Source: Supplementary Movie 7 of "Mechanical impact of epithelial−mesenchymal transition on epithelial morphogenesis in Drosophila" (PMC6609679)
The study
The authors film living Drosophila embryos as the mesoderm, a sheet of cells on the ventral side, folds inward. They use laser cuts and computer modelling to ask which forces act in this folding.

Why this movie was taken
Some mesoderm cells contain a line of myosin II running along the apico-basal axis, which the paper calls a cable. Here one such cable is targeted with a pulsed 532 nm laser. Green is myosin II, tagged with eGFP at its own gene (sqh knock-in, KI-sqh::GFP). Single panel, transversal view of mesoderm cells; the apical side is presumably at the top, but it is not labelled. According to the methods, such cuts follow a 27 µm line at about 30 µm depth. The printed clock runs from -6.0' to 9.5' in steps of about 0.5; zero is presumably the cut. The prime mark would normally mean minutes, but seconds are more likely for this kind of experiment. The scale bar is probably 5 µm, as in the matching figure.

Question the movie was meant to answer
What, if anything, happens to the myosin cable when it is cut with a laser?

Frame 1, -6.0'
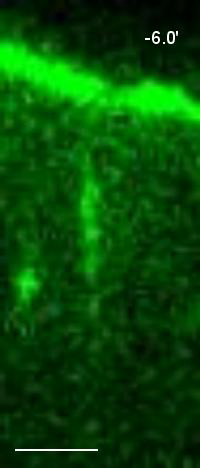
Mesoderm cells here are tall columns in the ventral epithelium, and two pools of myosin II could be pulling on them. The tag sits on Sqh, the myosin regulatory light chain, so the signal reports where motor accumulates, not how much force it makes. The strongest pool is a dense band along what is presumably the apical surface; in Drosophila mesoderm, Rho1 and Rho kinase activate this apical actomyosin, which constricts cell apices and bends the sheet inward.

The second pool is the laser's target: an intact, nearly straight strand whose bright part runs down the apico-basal axis for roughly 6–7 µm, if the bar is 5 µm. It fades out about 2 µm short of the apical band and continues only faintly on the basal side, so the frame does not show whether it is anchored at either end. A compact myosin cluster lies about 4 µm to one side, level with the cable's basal end, perhaps part of a neighbouring cable crossing the optical section.

Other work places such myosin on the lateral membranes of constricting cells and proposes that it exerts tension along the apico-basal axis (PMC8896829), which could shorten the cell or pull the apical surface inward. Cutting tests this: a tensed cable should snap apart, with its ends recoiling, whereas a slack one should barely move. Straightness hints at tension but cannot prove it.

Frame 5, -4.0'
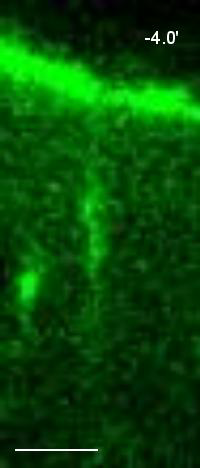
The cell holds its myosin cable steady over these two clock units: the strand keeps its length, place and nearly straight course, with no break or steady shortening. Myosin is unevenly bright along it, but the bright patches vary from frame to frame without travelling in one direction, so this is probably noise, possibly mixed with small shifts in or out of the optical section. A cable that stays the same length could still be under tension, if its pull is balanced by the cell's resistance.

The apical band also barely moves. Mesoderm folding takes minutes and apical myosin pulses about every one to two minutes in other studies, so this stillness favours reading the clock as seconds. Over so short a time, persistence says little about myosin turnover.

The neighbouring cluster remains and now looks drawn out along the apico-basal axis, which modestly supports its being part of another cable.

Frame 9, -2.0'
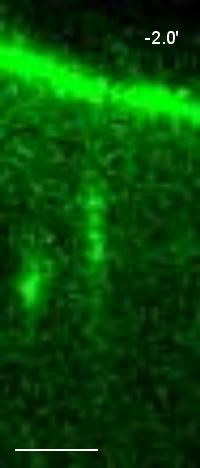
The mesoderm cell still holds its myosin cable at steady length and position, with no break, recoil or build-up before the cut. The bright part spans about 6 µm, and a fainter tail recurs basal to it for another 3–4 µm, so myosin probably extends further along the cell. The beads along the strand change too irregularly to show myosin clusters assembling or moving. The neighbouring cluster creeps basally by a few tenths of a micrometre, so slow tissue movement is part of the baseline.

The apical band keeps its overall slope but has a thin spot about 1.5 µm to one side of the cable's axis, recurring in most frames. This could be where the apical myosin pools of two neighbouring cells meet. The cable itself is not isolated from the band: across successive frames a faint thread recurs between them, leaning toward the thin spot, though it is too weak to follow in any one frame. In another movie of this study, with a membrane marker, such a cable runs along lateral cell borders and reaches the apical myosin, so a lateral position is likely here, although no membrane is labelled.

The steadiness gives a useful baseline: a sudden gap or end displacement after zero would stand out from this flicker.

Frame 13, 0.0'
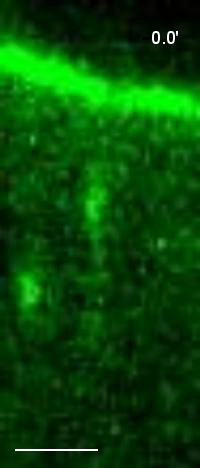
The targeted cable loses about half of its myosin signal from its basal half right at clock zero, the first change that stands out from the earlier flicker. Until -0.5' the strand is continuous and, if anything, visible slightly further basally. At 0.0' only its apical 3–4 µm stays bright, thinning into a faint thread, with dim patches further basal.

The loss is not confined to the cable. Diffuse cytoplasmic myosin at the same depth also dims, by roughly a quarter between the cable and the neighbouring cluster, while deeper cytoplasm and the apical band do not. The cluster stays bright too, but it lies a few micrometres basal to this dim zone, so it is not a control for it. Signal is therefore being lost across a strip at the targeted depth, as expected if the laser bleaches GFP along its line, whether or not it also severs the cable.

Mechanics should help separate these: a tensed cable should spring apart once cut. So far the brightest bead of the apical remnant sits where it was at -0.5', showing no clear recoil; the basal part is too faint to judge.

The apical band holds its position. Its thin spot is less distinct now, but one frame cannot show that apical myosin has rearranged.

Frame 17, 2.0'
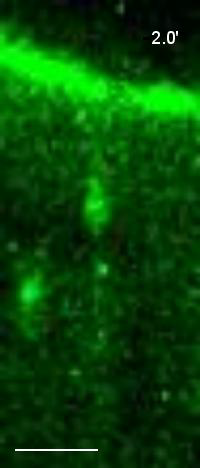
The myosin cable now looks interrupted: its apical part becomes a blunter piece about 4 µm long, and the thread basal to it breaks into faint patches. The thread is still traceable at 0.5', but from 1.0' a dim gap approaching 1 µm separates the apical piece from a weak bead on the original line, and no continuous strand returns by 2.0'. This sustained loss argues against a single-frame focus shift.

Diffuse myosin at the same depth falls in parallel, to a little over half its earlier signal by 2.0' on the neighbouring cluster's side and less on the other. So the strip of loss is deepening across several cells or their borders, and bleaching must explain at least part of the gap. Small bright specks appear more often from -0.5' onward; they may mark laser pulses, in which case the exposure is drawn out and the loss need not be one instantaneous cut.

The apical piece's brightest part stays within about 0.3 µm of its earlier position. If the cable is severed, any recoil of this end is small so far, meaning low tension, strong drag, anchorage to surrounding cytoplasm or cortex, or motion too quick to catch.

The apical band's thin spot looks like a narrow notch at 0.5' and a wider dim stretch at 2.0', but it is no weaker than before the cut, so apical myosin shows no clear response.

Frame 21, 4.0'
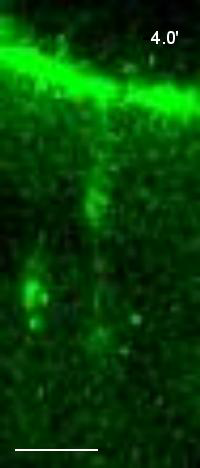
The targeted cable goes on losing myosin signal around the cut without a clear spring-back. The apical piece dims by 3.5' and is patchy by 4.0', and its basal tip ends about 0.4 µm more apical than at 2.0', while its brightest part barely moves. Such shortening can come from signal lost at the tip as easily as from retraction.

The surrounding cytoplasm supports the first reading: diffuse myosin at this depth keeps falling, to under half its pre-cut signal, and the strip of loss broadens apically. The neighbouring cluster's core remains bright, but its flank facing the strip dims too. The dimming therefore spreads beyond one cable, as continuing bleaching would.

Basal to the apical piece, a thin beaded thread is clear at 3.5' and fainter at 4.0' on the original line, in the same place as the weak bead seen earlier. Probably a little labelled myosin has remained there since the cut. An intact cable with mostly bleached GFP fits this, as does a severed cable whose ends have stayed close.

The apical band's notch opens and closes as before. A spur at 3.0' and a faint thread at 3.5' and 4.0' run from beside the notch toward the cable, continuing the faint link seen before the cut, perhaps along a lateral border.

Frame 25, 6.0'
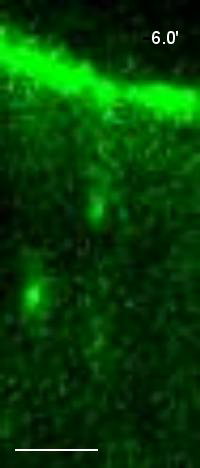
The gap in the targeted cable deepens as its last linking myosin fades. A stretch of about 2 µm basal to the apical piece falls almost to the level of its surroundings by 6.0', and the thin thread seen at 3.5' does not grow back. Weak patches beyond it persist and now reach farther basally than the tail did before the cut.

The apical piece fluctuates in brightness and is a compact spot by 6.0'. Its basal tip has crept apically, by several tenths of a micrometre since 4.0', though with strong flicker. Because the brightest part hardly moves, this looks more like erosion of signal at the tip than the piece being pulled back whole, but slow retraction against drag is not excluded.

The diffuse myosin at this depth has reached its lowest level and stops falling, and the scattered specks fade after 5.5'. If those specks mark laser pulses, exposure lasted until about now, so the widening gap cannot be read as the relaxation after a single cut.

The uncut neighbouring cluster keeps its total signal but has lost brightness on its flank facing the strip, so it too is touched by the loss.

The apical band holds its slope while its notch closes and reopens, and the possible link to the cable remains faint and intermittent. Losing cable signal has not visibly relaxed the apical surface.

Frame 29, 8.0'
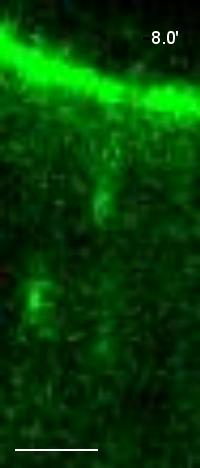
The targeted myosin cable now appears as two aligned pieces with a gap between them that does not fill in but has grown. The apical piece lengthens again to about 3.5 µm from 6.5' to 7.5', so its compact form at 6.0' was not lasting contraction. Basal to it, a beaded segment sharpens at 7.0' and then fades, so some myosin remains along the original line, moving in and out of focus or too dim to resolve in single frames.

The darkest stretch between the pieces now spans about 2.7 µm, against roughly 1 µm at 2.0' and 2 µm at 5–6'. In this interval the apical tip holds still, and the growth comes mostly from the basal side. Recoil of a basal end could do this, but so could loss of the last bleached myosin there. The neighbouring cluster has also been moving basally since before the cut, so slow tissue movement accounts for part of it, and the shared sideways shift of a few tenths of a micrometre is tissue drift as well.

Diffuse myosin at this depth stays low but no longer falls, which fits an end to the laser's action.

The apical band keeps its slope while its notch flickers, again showing no relaxation.

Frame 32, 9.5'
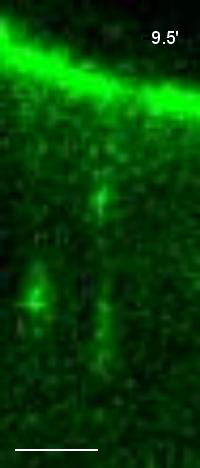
The cable ends the movie as two myosin segments on one line, with no continuous strand restored between them. The basal segment is visible in each frame from 8.5' and forms a fairly continuous streak about 5 µm long at 9.5'. Its far end lies some 1.5–2 µm deeper than the tail did before the cut, a basal gain that has built up since about 4.5' and so is more than one sharp frame. The neighbouring cluster has moved basally by about 1 µm over the whole movie, so tissue movement explains part of this. Recoil of a severed basal end, new myosin, or a change of focus could supply the rest.

The darkest stretch between the segments is now a little over 3 µm. The apical piece's tip moves only within the flicker of the last few frames but sits about 1 µm more apical than at 2.0', while the bright core has shifted less than half a micrometre. The ends of the signal have thus drawn apart slowly, yet the depleted cytoplasm beside them, only slightly brighter again by 9.5', shows that bleaching took part. Tension before the cut remains unproven.

A spur links the apical band toward the cable at 8.5' but is gone by 9.0', so attachment stays possible. The notch stays clear, but the band shows no obvious collapse or relaxation.

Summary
Mesoderm cells here carry two myosin II pools: a dense apical band, which in other studies constricts apices to fold the sheet, and a thin apico-basal cable that could pull the apical surface inward or shorten the cell. The myosin light-chain tag reports where motor accumulates, not its force. From -6.0' to -0.5' the cable persists as one strand, its bright part about 6 µm long with a fainter basal tail. At 0.0' its basal half loses about half its signal, and by 2.0' an apical piece of about 4 µm remains, separated by a gap of about 1 µm from weak patches. A faint thread across this gap is still seen at 3.5' and is gone by 6.0'. The gap widens to about 2 µm at 5–6' and a little over 3 µm at the end, as the apical tip recedes by about 1 µm and a basal segment becomes clear farther down the cell. Diffuse myosin at the same depth also falls, to under half its earlier signal beside the cable by about 4', and recovers only slightly. The neighbouring cluster's core, which lies basal to this strip, persists, and the apical band neither collapses nor visibly relaxes.

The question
The movie answers partly. Laser targeting interrupts the myosin cable: one strand at -2.0', a shortened apical piece at 2.0' and 6.0', and two separated segments at 9.5'. But the loss covers a strip of cytoplasm as well as the cable, so bleaching certainly looks to be part of it, and the surviving cluster is not at the right depth to argue against this. In another tissue, too weak a laser setting bleaches the label without rupturing the cytoskeleton (PMC10366990). The slow widening could be severed ends drawing apart against drag. It could also be drawn-out laser exposure, hinted at by specks from about -0.5' to 5.5', eroding the signal, with slow basal tissue movement adding to it. No fast snap is seen, and the apical piece's core moves less than half a micrometre. A real cut is plausible, but severing and tension both remain unproven. No continuous cable re-forms by 9.5'.

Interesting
First, cable myosin reaches 1.5–2 µm farther basally late in the movie than before the cut, more than the neighbouring cluster's movement alone explains. Recoil of a basal end, new recruitment or a focus change could each add to it. I am fairly confident of the gain but not of its cause. Fast volumetric imaging with photoconverted cable myosin would separate old from new motor.

Second, the apical band has a thin spot about 1.5 µm to one side of the cable's axis, and a faint thread leans from the cable toward it before and after the cut. The cable may lie along a lateral border and join apical myosin, as it does in another movie of this study that labels membranes. My confidence is moderate. A membrane and E-cadherin marker, imaged in three dimensions, would test this here.

Third, the apical band keeps its slope after the interruption. One cable may contribute little to apical shape, neighbouring cells and apical tension may hold the surface in place, or the cable may not have been severed. Membrane tracking after cuts to one or several cables, with bleach-only controls and longer filming, could distinguish these; the same recoil protocol films for about 90 seconds to reach the plateau, far longer than here if the clock is in seconds.

